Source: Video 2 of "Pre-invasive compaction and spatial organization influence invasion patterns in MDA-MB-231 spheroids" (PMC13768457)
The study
The authors grow spheroids of the human triple-negative breast cancer line MDA-MB-231 (3,000 cells per well, 72 h, round-bottom ultra-low attachment plates, Spheroid Formation ECM), with or without a collagen-containing Invasion Matrix added on top, and film them at 37 °C and 5% CO2.

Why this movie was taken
It follows one spheroid over time, apparently with Invasion Matrix (implied by the text, not stated in the caption). Single panel, phase contrast, 4x objective, no fluorescent marker; the dark mass is the spheroid. Z-stacks of 10 planes, 54.1 µm apart, were recorded; which plane is shown is not stated. Images are 119 min apart; the text gives about 55 h of imaging for this spheroid. No clock is visible in the first and last frames, and each image is repeated many times in the file. Numbers 1–9 and yellow triangles, where present, were added by the authors to mark individual cell extensions. Scale bar 500 µm.

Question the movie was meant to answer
How do the spheroid edge and any extensions from it change over time?

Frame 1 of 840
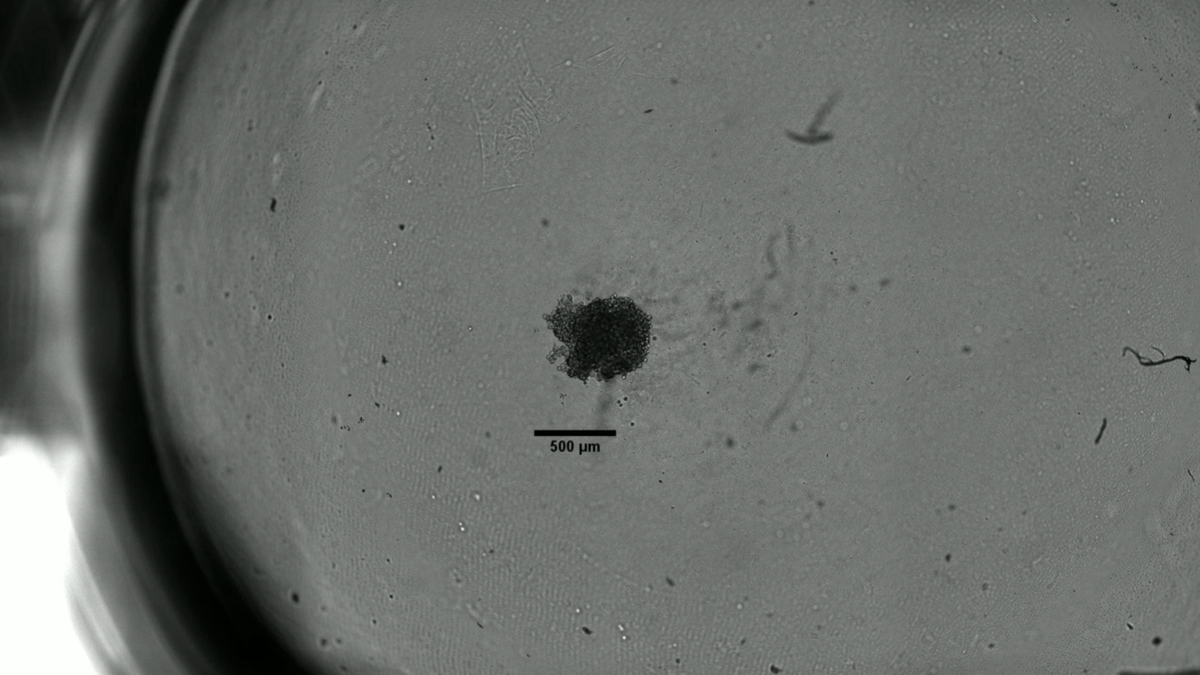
The MDA-MB-231 cells are packed into one multicellular aggregate, and none has yet visibly sent an extension into its surroundings. These mesenchymal-like cells are known from other work to have little E-cadherin, so they hold together largely through integrins and shared matrix, which is why the added Spheroid Formation ECM helps them aggregate. The thick core blocks and scatters light, making a dark mass roughly 500–600 µm across.

Cohesion is uneven: the flank away from the nearby well wall is compact and rounded, while the flank facing that wall is lobed and granular, with small cell clusters only loosely joined to the body. This probably reflects incomplete compaction or disturbance when matrix was added, rather than invasion, since no slender processes radiate from it. Blurred streaks beyond the compact side lie out of focus and could be matrix or debris; they cannot be read as cells.

If collagen-containing matrix surrounds the spheroid, as the text implies, rim cells can grip its fibres through integrins, push out actin-driven protrusions, pull by actomyosin contraction and, where pores are tight, cut a path with proteases such as MT1-MMP. The experiment asks whether, over about 55 h, adhesion to the matrix outcompetes cohesion at this edge.

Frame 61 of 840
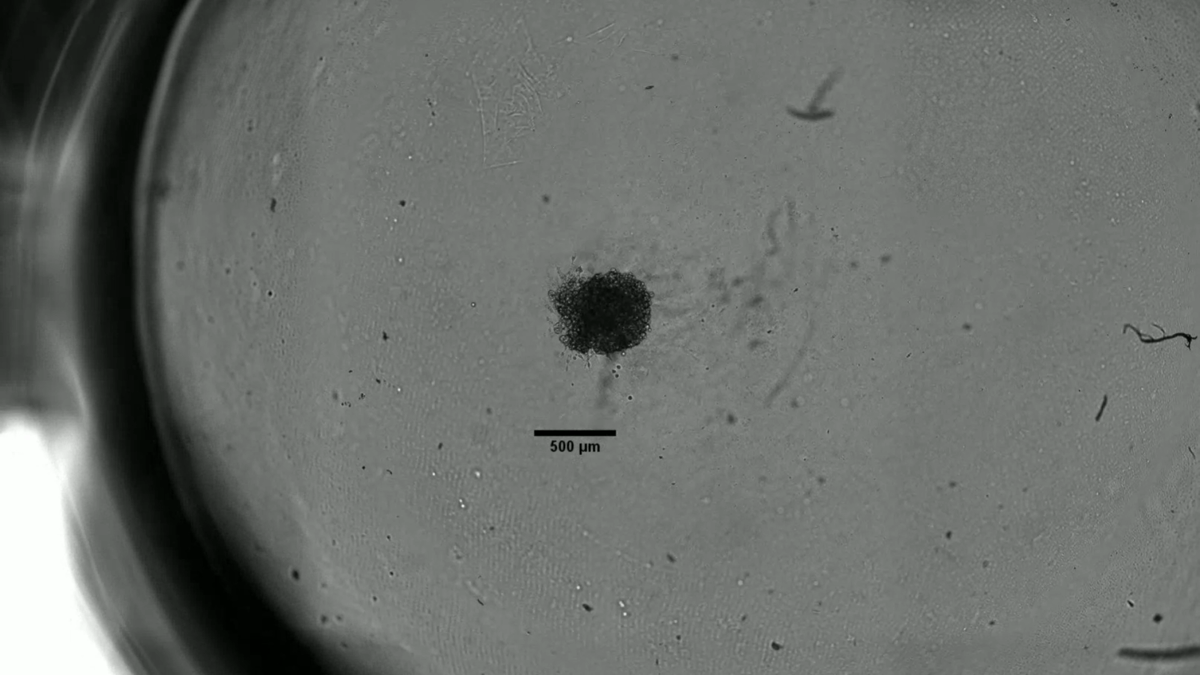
The spheroid is still consolidating rather than invading. Over roughly 4 h (two imaging intervals, assuming even frame repeats), the MDA-MB-231 cells on the flank facing the well wall have closed much of the cleft between their lobes, and that side now forms a rounder, more continuous granular rim. This supports the earlier idea of incomplete compaction there. Neighbouring cells are probably gaining integrin–matrix and cell–cell contacts and pulling the loose clusters in by actomyosin contraction, though slight rotation or a different focal depth could also hide part of the cleft.

The compact flank and overall diameter have barely changed, so the rearrangement is local, with no clear sign of growth. The rim on the remodelled side looks slightly frayed, perhaps cells starting to probe the matrix, but no distinct long extension is resolved. The spheroid's apparent displacement is shared by the surrounding debris, so it is not migration.

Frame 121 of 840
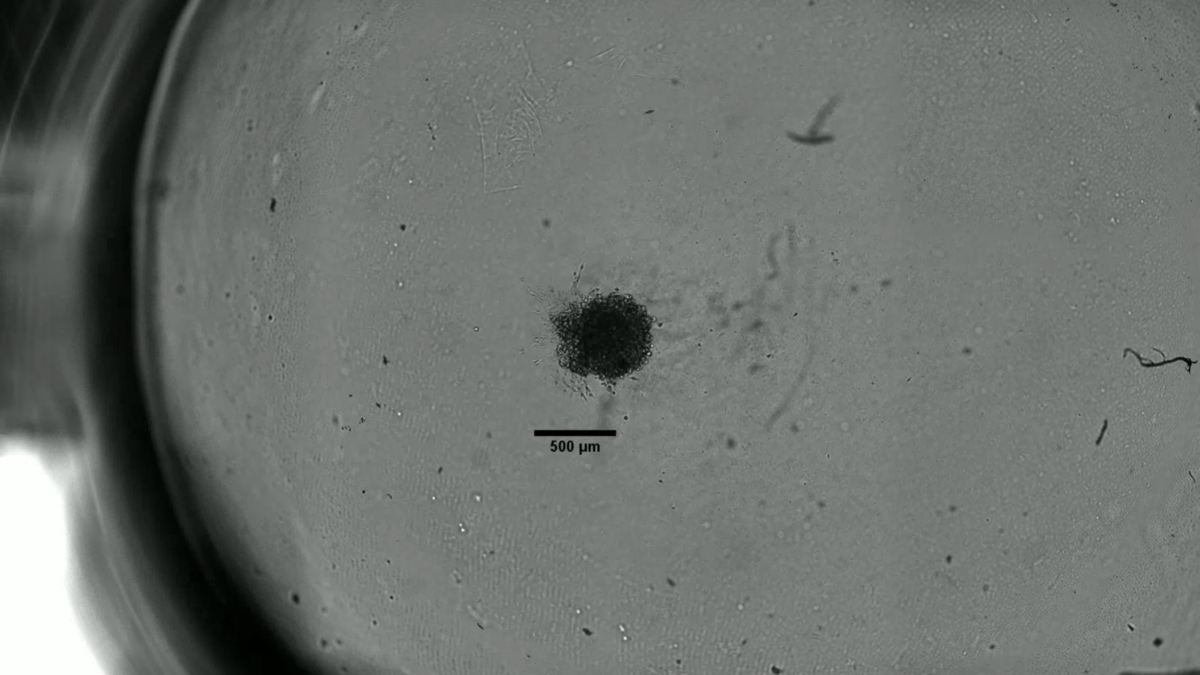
The MDA-MB-231 cells have begun to move from consolidation toward invasion, about 8 h into imaging. On the flank facing the well wall, where cohesion was weakest, rim cells now send out thin processes. One slender strand, only a short chain at the previous image, projects roughly 100 µm or more from the shoulder of that flank, and fainter radial processes beside it reach nearly 300 µm. Short elongated elements also fringe the adjacent lower margin, some apparently separate from the mass.

Such spindle shapes fit mesenchymal protrusion: actin polymerisation extends the front, integrins grip the matrix and actomyosin pulls against it. The movie gives some evidence of that pull: small dark particles below the lower margin and beside the compact flank have moved about 25–55 µm toward the spheroid since the start, while distant debris stayed still. The matrix around the rim is therefore probably being drawn inward, even beside the flank that has not sent out cells. In other collagen assays spheroids contract the matrix from the outset, and cutting the tensed collagen reduces invasion (PMC4896628).

The core's diameter is little changed, and the compact flank has no comparable strand. Outgrowth is therefore local, probably where loosely held cells can exchange neighbour contacts for matrix adhesion most easily, rather than a general expansion driven by proliferation.

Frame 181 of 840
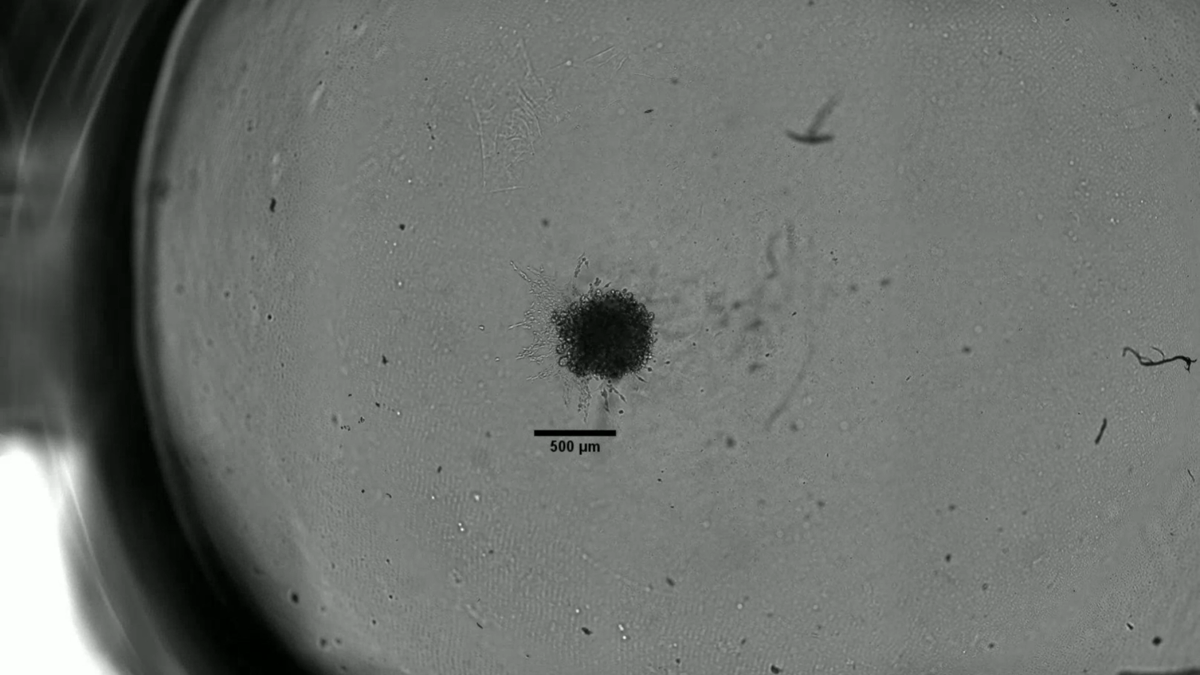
By about 12 h, the MDA-MB-231 cells are invading along several fronts rather than from one shoulder. The wall-facing flank now bears a fan of fine, roughly radial lines, most reaching about 300 µm outward and the longest roughly 430 µm, and strands at the lower margin extend to about 250 µm. The fan was fainter one image earlier and is clearest now, though a focal shift may exaggerate that step.

Some of these lines are already beaded and so are probably files of elongated cells, while others could be collagen fibres pulled taut and aligned by rim cells; phase contrast cannot separate them. In other collagen assays, actomyosin contractility orients fibres radially around tumour spheroids (PMC4773852), and invasion is biased along radial fibres (PMC8887745), so the two may go together. The beaded look of the lower strands suggests cell bodies advancing along them.

The body stays near 600 µm wide and its wall-facing outline has rounded further, so consolidation and escape are happening together. The compact flank shows only short projections, so invasion remains asymmetric.

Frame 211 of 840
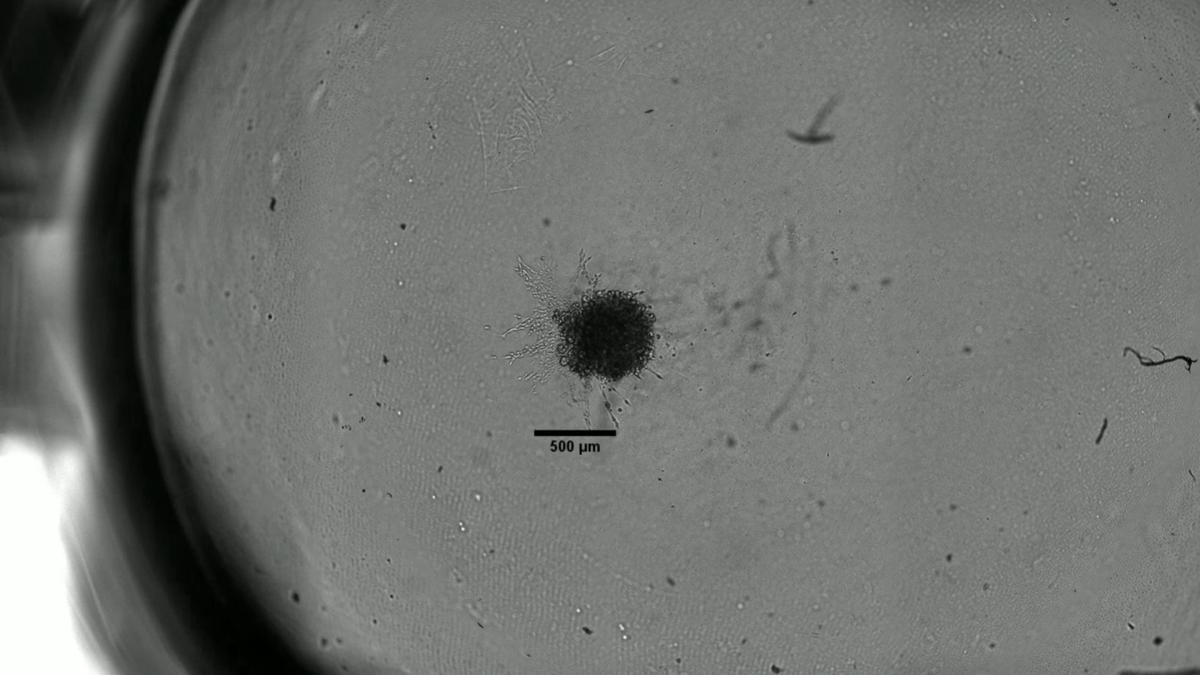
The MDA-MB-231 cells are turning the faint radial fan into distinct invasive strands. Over this single interval, to about 14 h, the fine lines on the wall-facing flank have become several thicker, beaded, partly branched strands along much the same paths. The longest still ends roughly 430 µm from the rim, about where it was, so the main change is filling in of the paths, with only the mid-fan tips gaining some tens of micrometres.

This order supports cells following existing tracks: leading cells or aligned collagen probably open a low-resistance path, and followers move along it by integrin traction. A slight change in focal depth could add to the contrast.

The lower margin's longest strand has advanced to about 250–300 µm, and a short spike now projects from the lower part of the compact flank. Core width is unchanged, and 2 h is too short for division to explain this, so migration dominates.

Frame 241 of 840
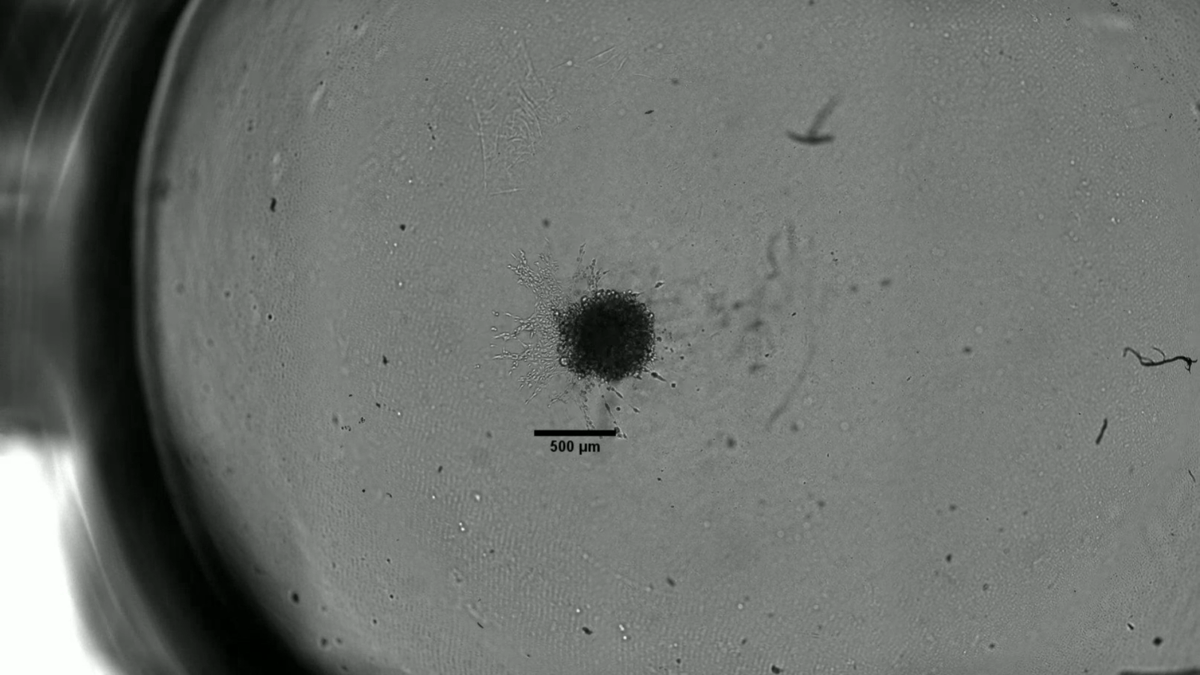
The MDA-MB-231 cells are now invading in two ways at about 16 h. On the wall-facing flank they mainly fill in existing paths: the strands look denser and more granular near their bases, while the longest tips gain only tens of micrometres, to roughly 450 µm out. This fits followers feeding in behind leaders, perhaps because denser matrix ahead must be remodelled before the leaders can go farther. One strand at the upper shoulder has become less distinct, through retraction or loss of focus.

At the compact flank, the short spike has become a spindle whose tip lies about 150 µm from the rim, with a thin tail still joining it to the mass. This is the shape of a mesenchymal cell stretched between its neighbours and the matrix. A smaller spindle off the flank's upper edge shows no visible tail, so that side is joining in, perhaps by single-cell escape. At the lower margin the leading cells appear as separate dark bodies, though thin connections may be unresolved.

Particles close to these margins have now been carried roughly 40–110 µm inward since the start, while distant ones have not moved, which supports matrix traction on this side too. The core remains near 600 µm, with a smoother outline.

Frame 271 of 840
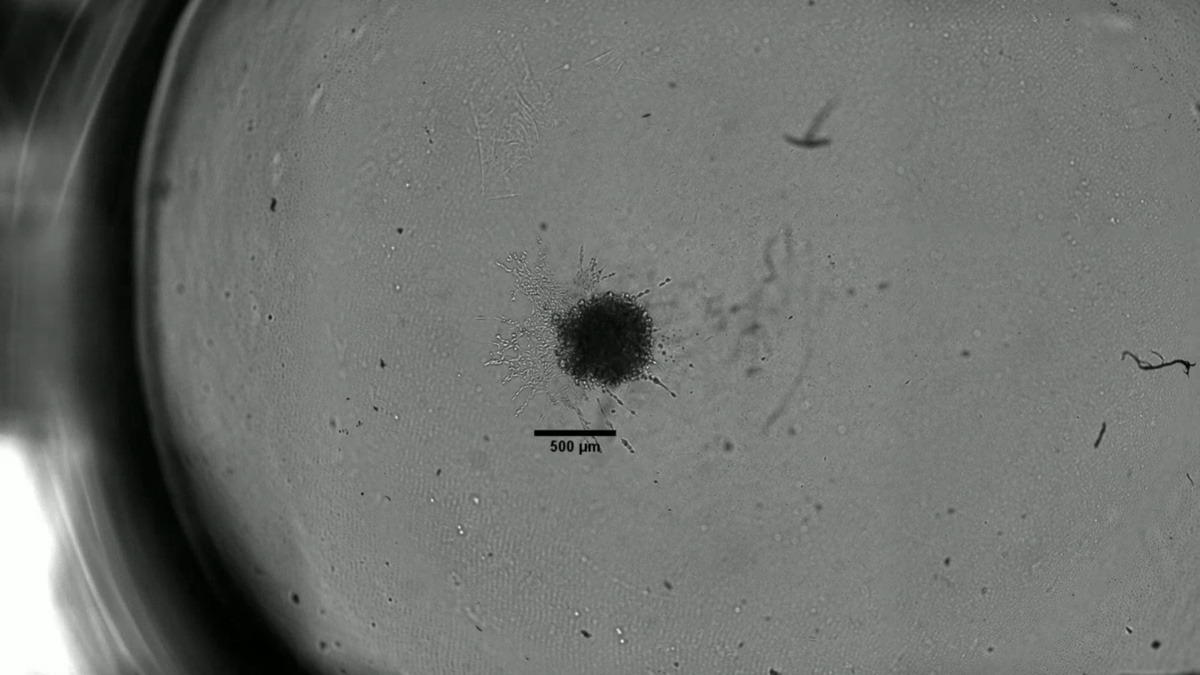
By about 18 h, the compact flank has joined the invasion. The small spindle off its upper edge now leads a slender, beaded strand ending nearly 200 µm from the rim, tens of micrometres farther out than before. Lower on that flank, the tailed spindle has become a thicker strand still running back to the rim. At the lower margin, the leading dark bodies have reached roughly 400 µm, the largest advance, and still look separate from the mass.

The wall-facing fan is denser, and its longest tips have moved to about 500 µm, so its leaders are still advancing. Followers probably use tracks that leaders opened by traction and proteolysis. The upper-shoulder strand is distinct again, favouring focus over retraction. Wall-facing cells look bright and compact-flank cells dark; in the authors' z-stack of another spheroid, strands switch between these looks with focal plane, so the two fronts probably lie at different heights.

The core remains near 600 µm, so cells leaving it have not measurably depleted it, although division could be replacing some.

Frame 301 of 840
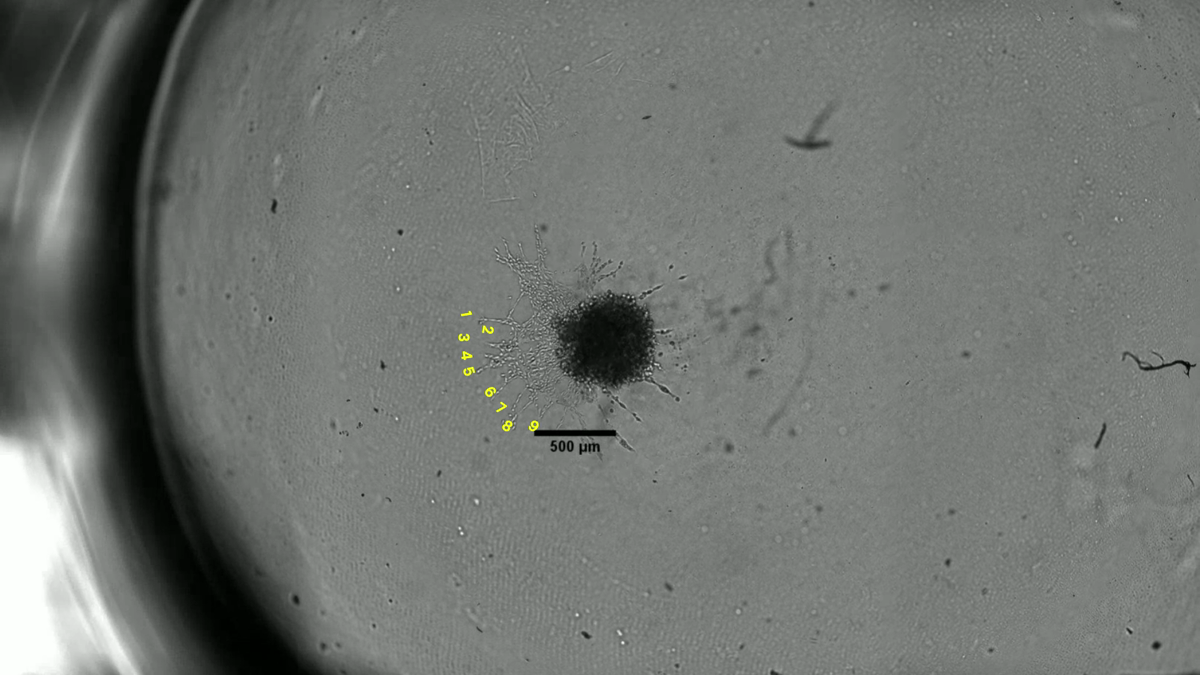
By about 20 h, the MDA-MB-231 cells on the wall-facing flank are sorting a granular fan into distinct, branching strands. The authors number nine extensions along its outer edge, and most of those tips remain around 450–500 µm from the rim, so organisation has changed more than reach there. At the upper shoulder, cells converge into a thick granular stem that forks toward its tips, with branches tens of micrometres farther out, at roughly 520–580 µm, and the neighbouring tuft has also splayed into several. Followers probably share a track opened by a few leaders, then split where the matrix offers alternative paths; better focus could sharpen this.

On the compact flank, the leading spindle of the upper strand has advanced roughly 80 µm and now appears separated from the cells behind it. That suggests single-cell escape, though a fine tether could be unresolved. The lower flank strand lengthened slightly, while the farthest lower-margin bodies scarcely moved. Advance is thus leader-specific, and the core stays near 600 µm.

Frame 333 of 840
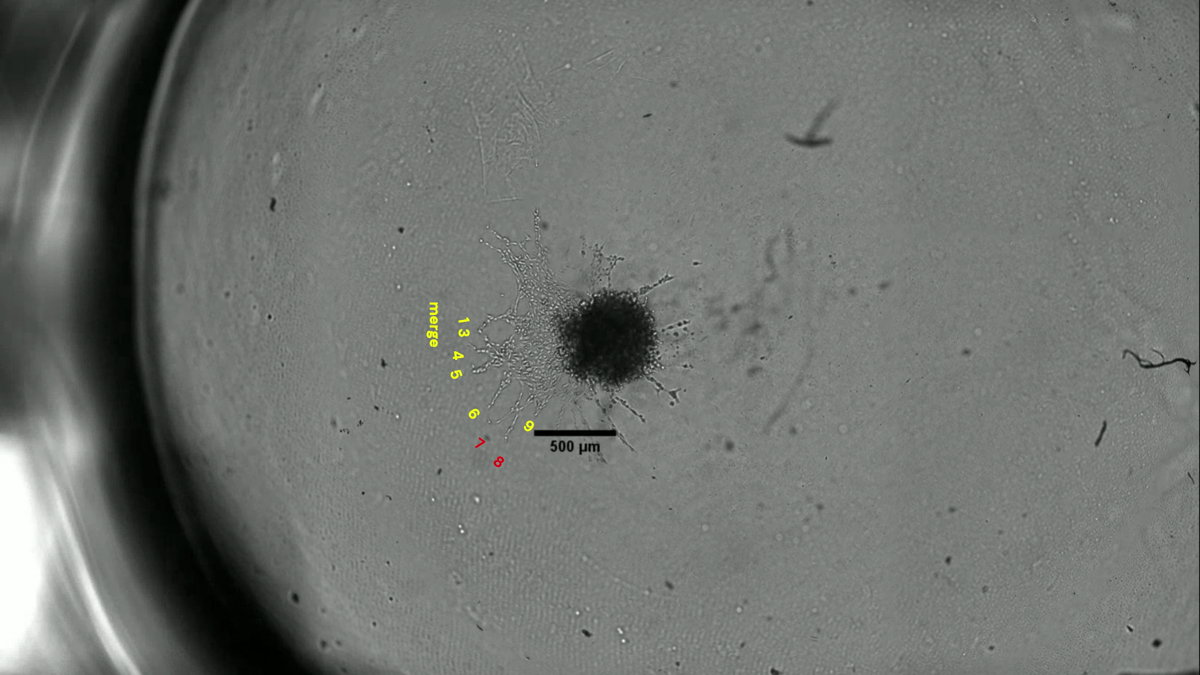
By about 22 h, the MDA-MB-231 cells are both extending and reorganising the invasive front. At the upper shoulder, the forked stem's leading branches have moved roughly 100 µm farther out, to some 600–700 µm from the rim, and strands in the lower part of the wall-facing fan have also lengthened. That is fast for whole-cell migration in collagen, so protrusion stretching or better focus probably adds to it.

In the middle of the fan, the authors mark extensions 1 and 3 as merging. Neighbouring leaders may be drawn together as each pulls on the same matrix, or may simply enter a shared track.

On the compact flank, the upper strand is thicker, with small bodies beyond it, consistent with followers behind escaping cells. The lower strand's tip has become branched without advancing, perhaps as its leader probes for another path. The dark body, rim included, measures about 620 µm.

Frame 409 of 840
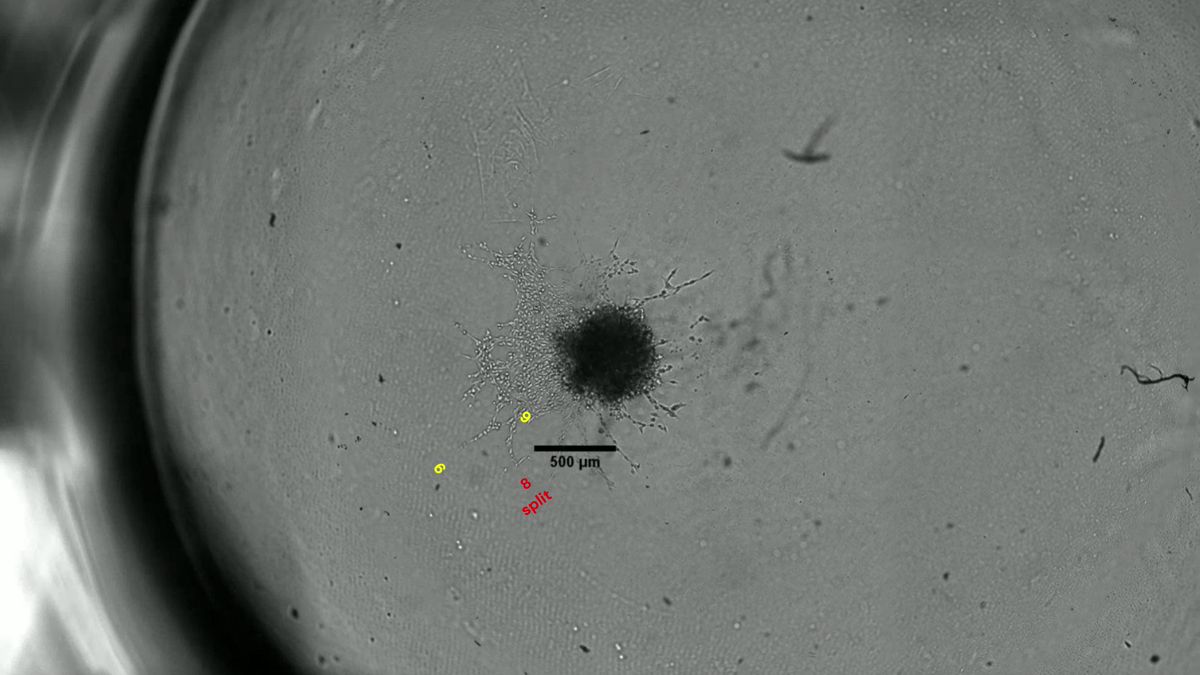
The wall-facing MDA-MB-231 cells are merging from separate strands into a broad, branching network by about 26 h, over two imaging intervals. The mid-fan strands first lose their identity, which the authors call restructuring. Extension 6 merges, apparently with 7, and 8 is then marked as split. Cell bodies, which look rounded in this focal plane, now fill much of the space between strands, while most fan tips gain only about 70–170 µm, so lateral filling outpaces advance. Followers probably spread sideways through matrix already loosened by proteolysis and traction; division may add cells.

On the compact flank, the upper strand has instead forked and lengthened by roughly 250–300 µm, to about 500 µm from the rim, mostly late in the interval. It now reaches beyond where small isolated bodies lay, so followers may have caught up with them, or an unresolved tether has become visible. The lower flank strand barely advances. The dark body, rim included, has widened slightly to about 640 µm, so the escape of cells is not shrinking it.

